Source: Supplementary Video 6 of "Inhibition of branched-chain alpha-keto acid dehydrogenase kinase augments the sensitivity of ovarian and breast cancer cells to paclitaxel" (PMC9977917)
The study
The authors use human ovarian and breast cancer cell lines to test whether blocking BCKDK, a kinase that controls breakdown of branched-chain amino acids, changes the response to paclitaxel, a drug that acts on microtubules. Time-lapse microscopy is used to follow the shape and division of single cells.

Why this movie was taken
It is the paclitaxel-alone condition, for comparison with cells given paclitaxel plus a BCKDK inhibitor. No BCKDK inhibitor is present here. MDA-MB-468 cells were chosen because they lie flat in interphase, so rounding at mitosis is easy to see. Paclitaxel was 9.5 nM. Single panel, greyscale, label-free transmitted light with no fluorescent marker; 10X CELLCYTE imager, 96-well plate. One image every 17 min; methods state 24 h of recording after paclitaxel was added. One second of video is 8.5 min of real time, so each image is held for many identical frames. No clock or scale bar is visible; exact start time and scale are not given.

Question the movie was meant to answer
How do the shape, division and fate of individual cells change over time in paclitaxel alone?

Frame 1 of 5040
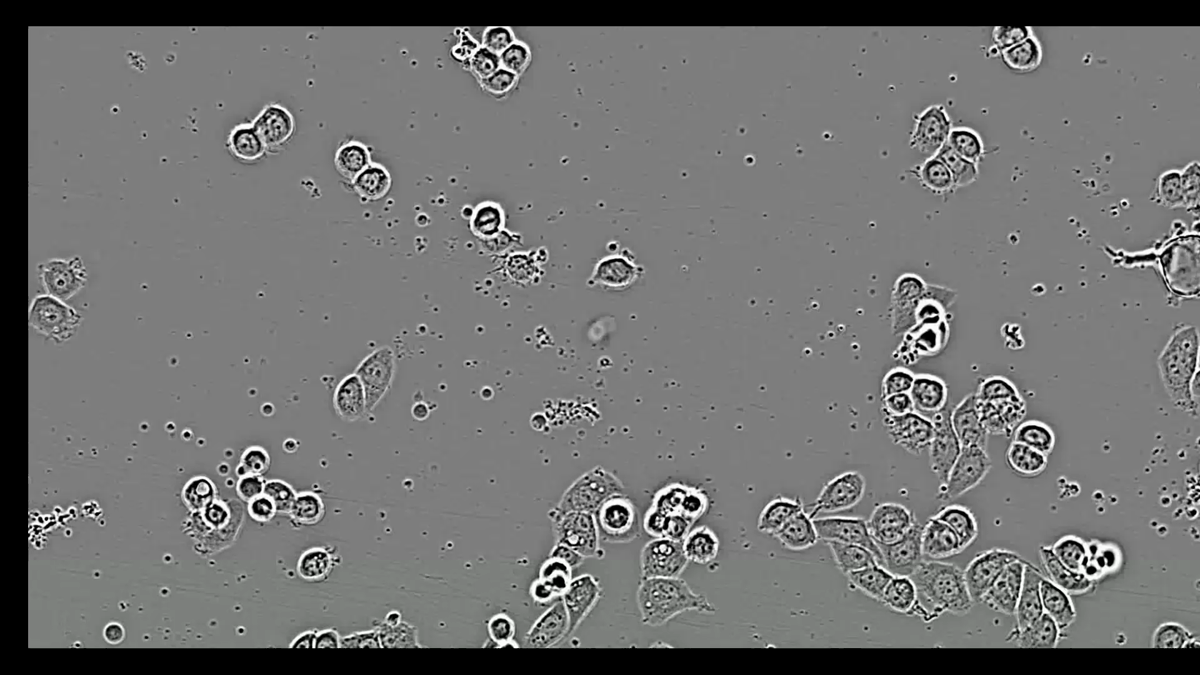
MDA-MB-468 cells are breast cancer epithelial cells that spread and adhere to one another in interphase, then retract and round up for mitosis as cortical actomyosin stiffens and adhesions loosen. Inside the rounded cell, dynamic microtubules form a bipolar spindle, and the spindle checkpoint delays anaphase until every kinetochore is attached; the cell then divides and its daughters flatten again. Paclitaxel binds β-tubulin within microtubules and suppresses their dynamics. In other work, low-nanomolar doses lengthen mitosis or produce multipolar spindles, followed by death, uneven division or slippage back to interphase without division. The movie can test which of these fates individual cells take, though spindles and checkpoint activity are not labelled.

At the start the population is asynchronous and mostly in interphase: flat cells form small islands with visible mutual borders, and their nuclei show dark nucleoli. A few cells are round and refractile; one, in the upper-middle part of the field, holds a dark central bar that may be a metaphase plate. Roundness alone is not proof of mitosis, because paired round cells could be recent daughters or poorly spread neighbours. Several very bright, fragmented clusters look like dying cells. With little drug exposure likely, these probably reflect background death, and they serve as the baseline.

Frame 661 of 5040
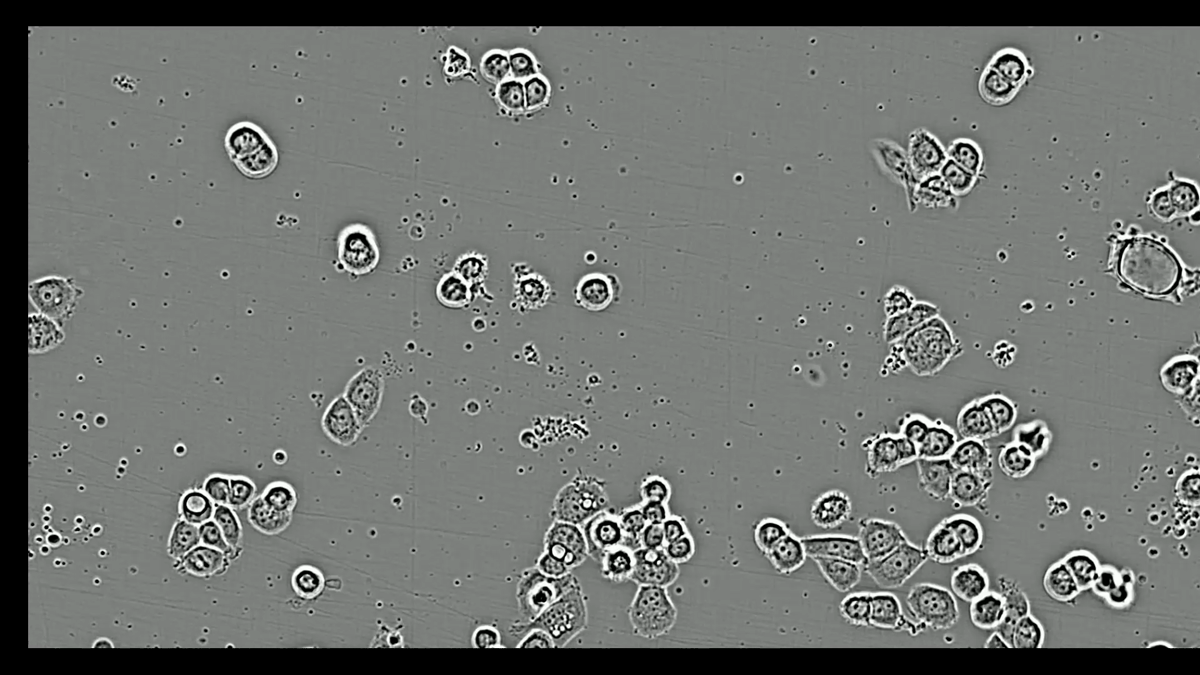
Over about three hours, the cells mostly change their adhesion and shape, with no synchronous mitotic arrest. The large island at lower right contracts and splits into smaller groups with rounder cells, while small round cells at lower left spread and gather into a compact island.

During the first image, arrows mark four rounded cells, the two isolated pairs at upper left. The authors offer this movie as an example of mitotic arrest, so these are probably their examples. In these hours, though, the left pair keeps a flat shared border and dark nucleolus-like spots, as rounded interphase cells would. The right pair draws into what looks like one sphere within about an hour, opens into two, then closes again. It is probably a loosely attached doublet turning end-on, so one round outline here can hide two cells.

Not all the very bright clusters were dying. The bright cells beside the upper right-hand island flattened within about an hour into a large, granular, spread cell: mitotic exit, possibly without division, or simple re-attachment. In the isolated pair at right, both cells spread and then rounded; one is now bright and shrunken, possibly dying. The presumed metaphase cell lost its visible bar, became lobed and then angular within about an hour, beside a granular cell that probably already lay at its foot; its outcome is uncertain.

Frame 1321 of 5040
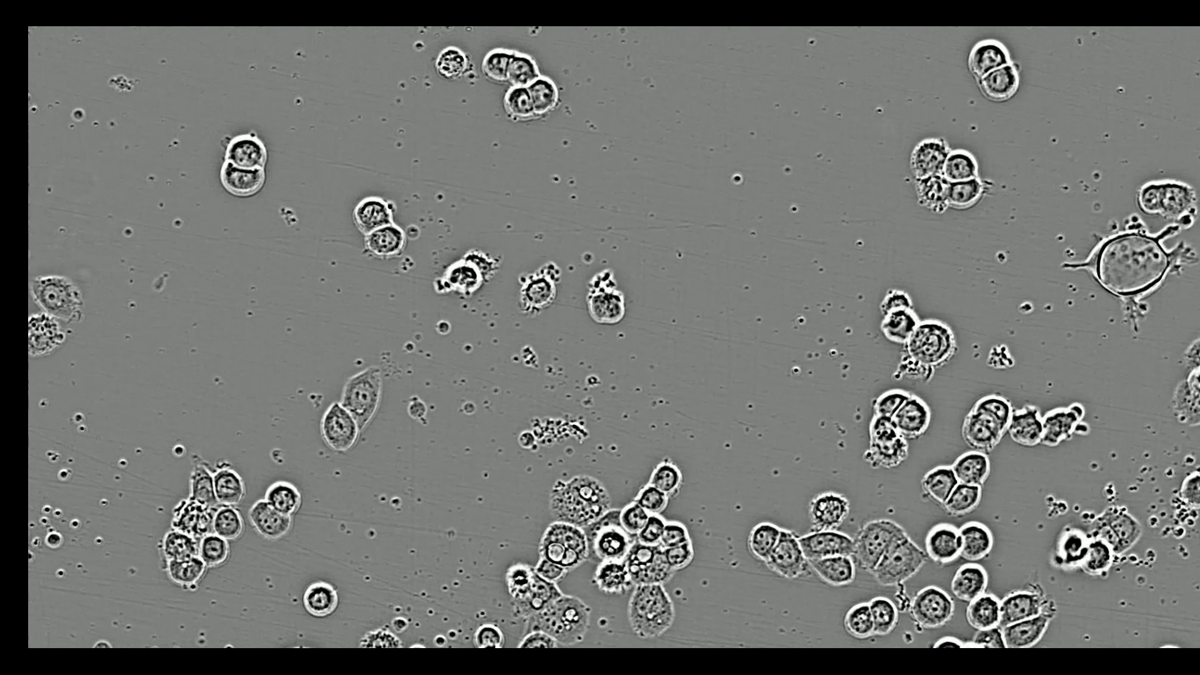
About six hours in, individual cells are taking different paths, and more of them are blebbing. The marked doublet at upper left-centre opens again from an apparently single outline into two similar-sized round cells. It looks like a division, but the same two cells were present at the start and have closed and reopened before, so loosely attached neighbours tilting and separating explain it better.

Near the right-hand islands, two neighbours rounded together, then lost their smooth outlines and blebbed over about an hour and a half. In the middle of the field, a smooth round cell also grew blebs. Blebs form where actomyosin pressure lifts membrane off the cortex; their persistence here suggests apoptosis, possibly after failed mitosis. I called death too early in that right-hand pair: the shrunken cell re-rounded before blebbing. In the lower-left island, a cell that had held a large clear vacuole turns coarsely granular at the end of this period while its neighbours stay intact, so it may be starting to break up.

Rounding alone remains ambiguous. The large flat cell at centre-right retracted into a sphere that still seems to show nuclear outlines, favouring lost adhesion over mitosis. Other flat cells barely changed, so arrest is not population-wide.

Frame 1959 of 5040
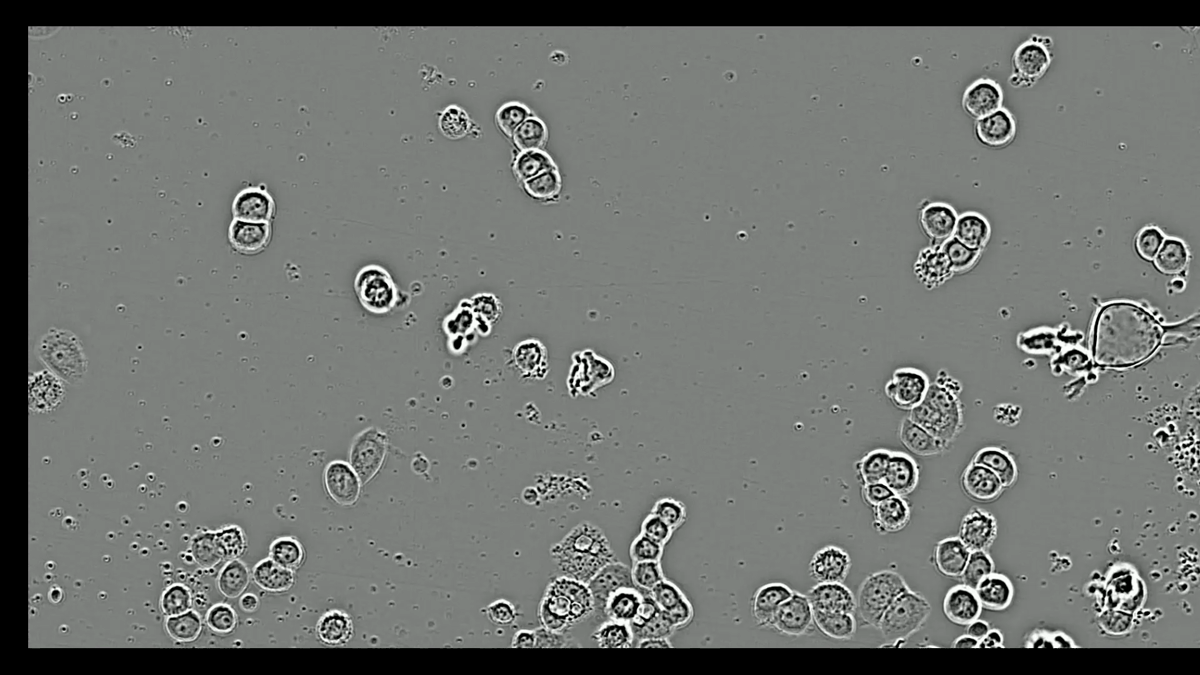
Between about six and nine hours, one cell breaks up outright and others bleb for hours, while rounding elsewhere has proved reversible. At lower left, the cell that had turned granular bursts into vesicles within about an hour, and these scatter among neighbours that stay intact and round. This is the clearest death so far, and it began in an attached island rather than from an isolated round cell. Apoptotic fragmentation or membrane lysis could produce it.

The pair that blebbed beside the right-hand islands stays bright and keeps changing its lobes for about three hours, with neither cell re-spreading. The mid-field blebbing cells also become knobbly or collapsed. This strengthens the case for apoptosis, in which caspase-activated ROCK1 drives forceful contraction and blebbing (PMC8087448), but no marker here confirms it or shows whether failed mitosis came first.

The large centre-right sphere re-flattened within about an hour and a half, beside a smaller cell with a clear border. That supports temporary loss of adhesion, although mitotic exit with unequal division remains possible. The two small bodies above it draw together into what looks like one sphere, and so does the upper-left-centre doublet, again probably by stacking. Two bright lower-right neighbours stay round throughout, compatible with mitotic delay or poor adhesion.

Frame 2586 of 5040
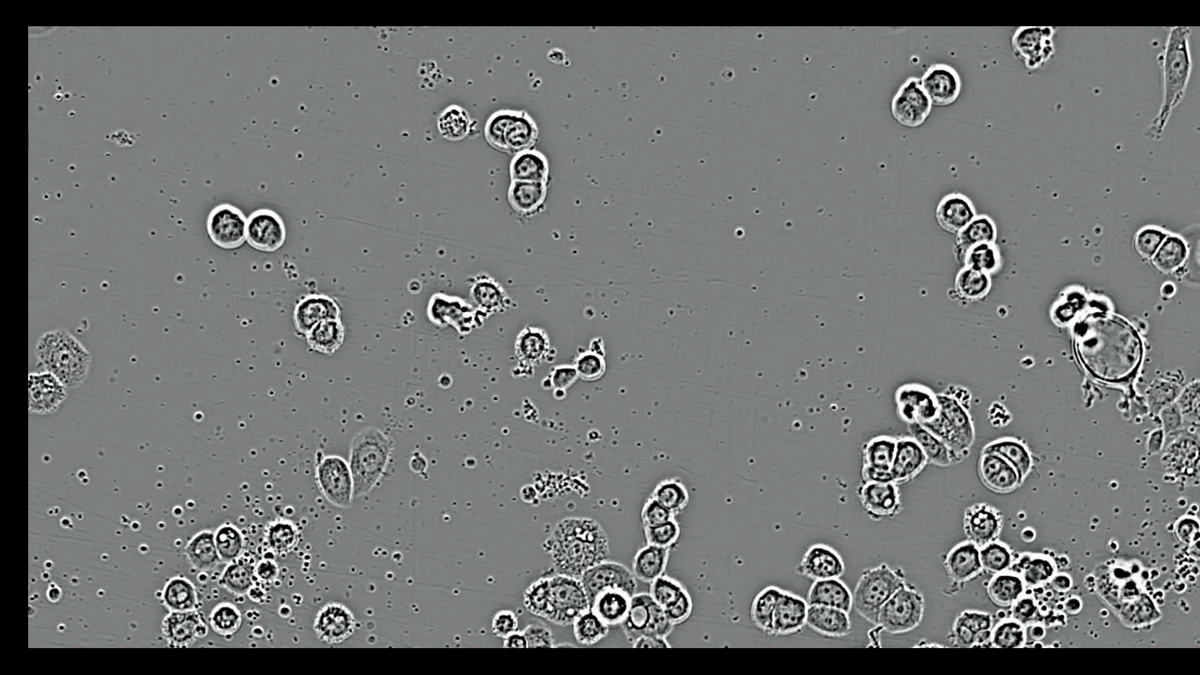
Around nine to twelve hours, the left-hand marked pair gives the best sign yet of mitotic entry, while other cells become more disrupted. From about ten hours both of its cells swell into full spheres that touch only at a point, making the pair about a fifth longer. Their nucleolus-like spots give way to an evenly mottled interior. Nucleoli disassemble as mammalian cells enter mitosis (PMC3347620), so mitosis is likelier here than simple rounding; both cells then stay this way for about two hours. The marked doublet beside it closes into one smooth outline and opens again into two slightly unequal, less refractile cells. As it has done this before, the two cells probably tilt rather than divide.

The round cell against the large flat centre-right cell stayed smooth for about two hours, then turned bright and lobed. That could be death after mitotic delay or an abnormal exit; its flat neighbour barely changed. A lower-left cell contracts and fragments, adding vesicles there, and one collapsed mid-field cell is now small rounded bodies, both supporting apoptotic break-up.

The vesicles beside the lower-right round pair came with a fragmenting cluster from below, so they do not prove that pair died. The large, smooth-contoured body at far right shortened its processes, probably retracting or swelling as adhesion failed.

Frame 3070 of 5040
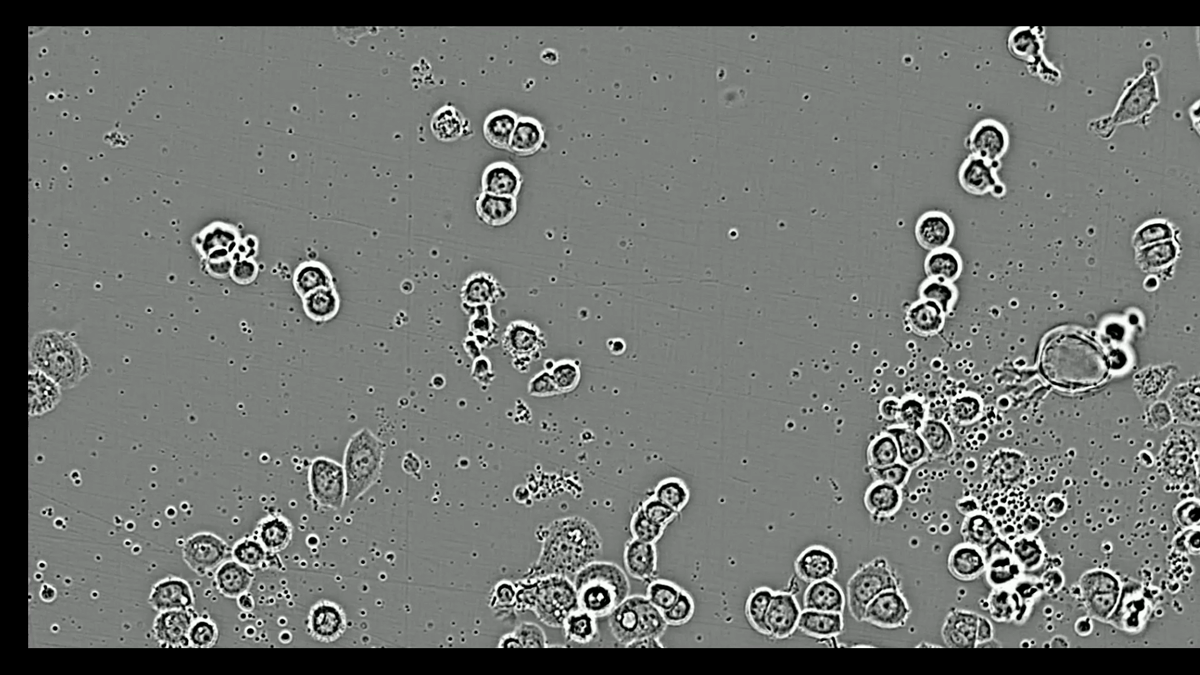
Around twelve to fourteen and a half hours, cell death becomes the dominant visible outcome, and some cells break up quickly. The large flat centre-right cell gives way to a vesicle-rich cluster within about 17 minutes, after its partner had become lobed, so its earlier stability did not mean survival. The rounded pair just below turns granular, then lobed, and within about another 20 minutes is a mass of vesicles beside one faint, granular cell, probably the surviving partner. Apoptotic blebbing and fragmentation fit, and membrane rupture could contribute. Because the large cell was flat beforehand, mitotic arrest was not its immediate state, although an earlier abnormal exit is possible.

At left, the marked pair stays as two smooth, mottled spheres, and one turns angular. In the last half hour its round partner abruptly gives way to a smaller round body and a bright, knobbly one. After nearly four hours in the rounded, mottled state, this could be a violent, unequal exit from mitosis or the start of apoptosis. The less refractile pair beside it rounds again, so its partial re-spreading did not last.

The smooth body at far right swings its processes around, suggesting weak anchorage. The dark bodies on it now lie outside, so they were probably overlying cells or fragments. Several flat cells elsewhere persist, so the response remains uneven.

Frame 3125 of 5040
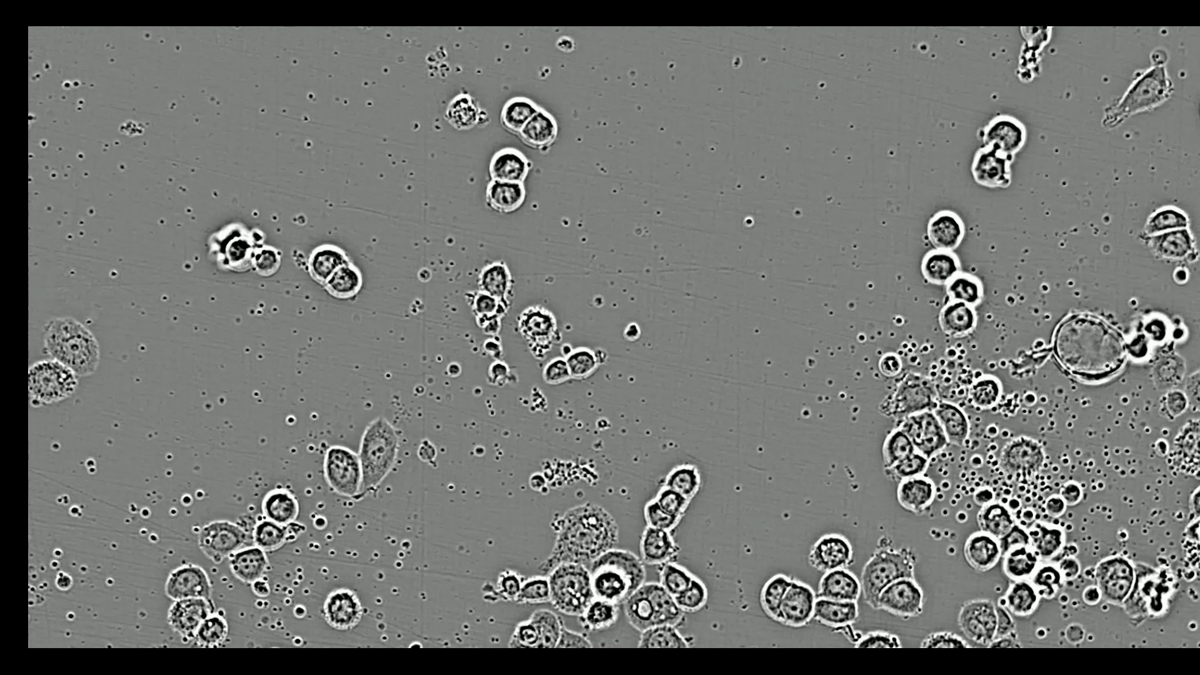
Over about a quarter of an hour, roughly one imaging interval, contraction continues in dying cells while at least one rounded cell apparently flattens. At the top of the right-hand island, a refractile round cell gives way to a broad, granular, low-contrast cell with a ragged edge, and a smaller round body beside it moves away. Rapid re-adhesion is the likeliest reading, possibly after mitosis. However, a cell that loses membrane integrity would also lose refractility, so it must stay spread before I call it a survivor.

The left-hand group overlaps into a tighter lobed mass, with two smaller round bodies still distinct. Apoptotic contraction fits, but so does the cortical blebbing that can accompany mitotic exit. The lobed cell at lower right becomes a knobbly cluster. Below the vesicle-rich area, the older cluster of round cells changes its lobes without breaking up, while the faint granular cell left where the rounded pair burst stays attached, so one of that pair has probably survived. The large smooth body at far right rounds further and gathers its processes into one stalk, which supports weakening anchorage. Most other pairs only shift or rotate.

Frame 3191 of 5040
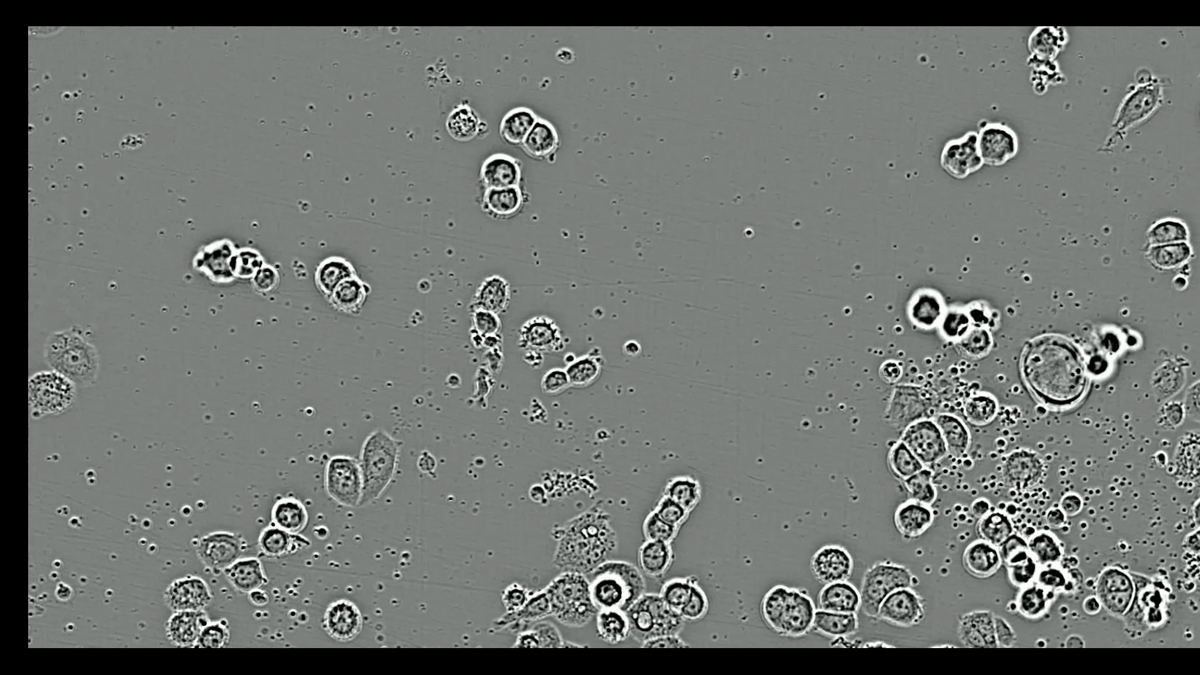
Over a single imaging interval, about 17 minutes, weakly anchored cells shift and blebbing continues, while some attached cells stay intact. The large smooth body at far right is displaced by more than half its diameter, still carrying its two lobed neighbours, and its stalk is no longer visible. This suggests that its last adhesion has retracted or broken; its smooth, swollen outline could also mean failing volume control.

The granular cell at the top of the right-hand island remains flat but turns fainter, with no distinct nucleus. That weakens my re-adhesion reading and makes loss of membrane integrity more likely, though extreme thinning is possible. Just below it, a mottled cell becomes smoother with clearer nucleolus-like spots, fitting a living interphase cell.

The chain of round cells above folds into a clump, where at least one becomes lobed, consistent with new apoptotic blebbing. The left-hand mass opens into a row of three unequal bodies, the smallest already smooth. Three bodies where two cells stood could mean an uneven division with blebbing or fragmentation, and the furrow, if there was one, fell between images.

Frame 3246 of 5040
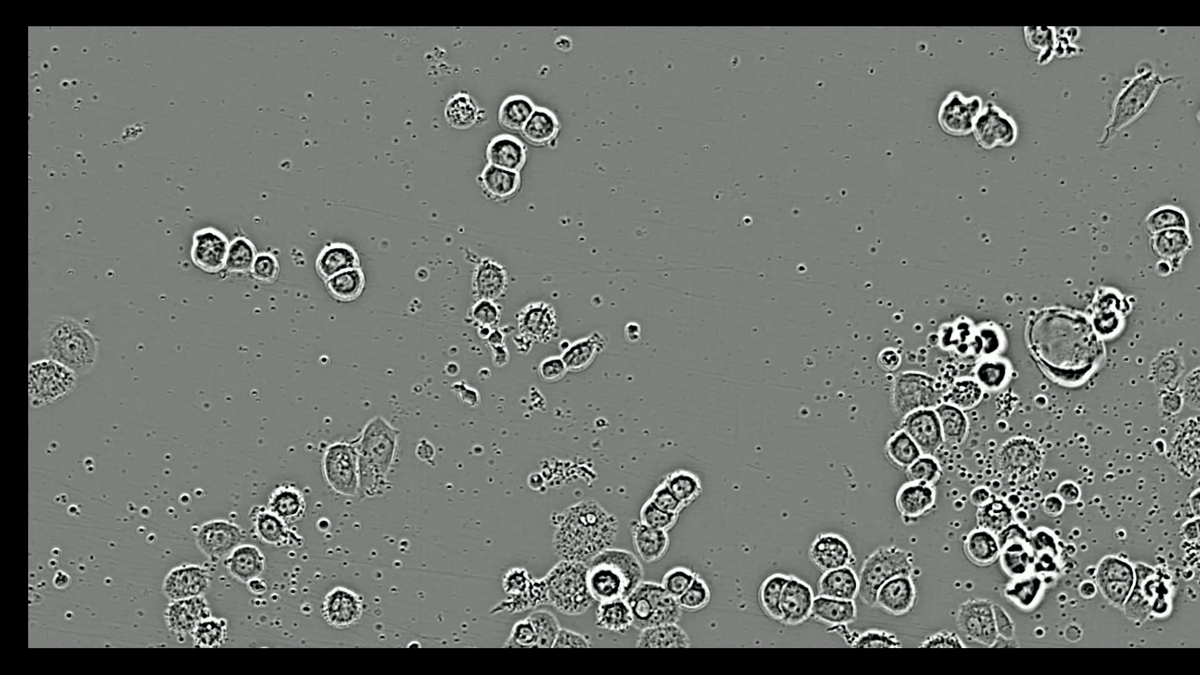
Over about 17 minutes, blebbing reaches more cells in this interval, yet some earlier signs of death prove reversible. In the isolated pair toward the upper right, one cell was already lobed; its smooth partner now also has an irregular outline. At the top of the right-hand island, the clump draws closer together and one body divides into many bright lobes, while a round cell just below turns coarsely granular and knobbly. Cortical contraction with membrane blebbing fits, probably apoptotic.

The left-hand group corrects my break-up reading. Its bodies smooth into three rounded cells: one large and two smaller, unequal and less refractile, where one rounded cell had been. The smaller two stay whole and lose their blebs, so an unequal division after nearly four hours of mitotic delay is now the likeliest reading. In other work, low-dose paclitaxel produces multipolar spindles and abnormal divisions (PMC10602348). The furrow itself fell between images, and without a DNA label a large bleb that pinched off is not excluded.

The faint granular cell on the island regains a clearer margin, weakening the case for membrane rupture. The large smooth body at far right shifts again and its lobed partners gather together, consistent with weak anchorage.

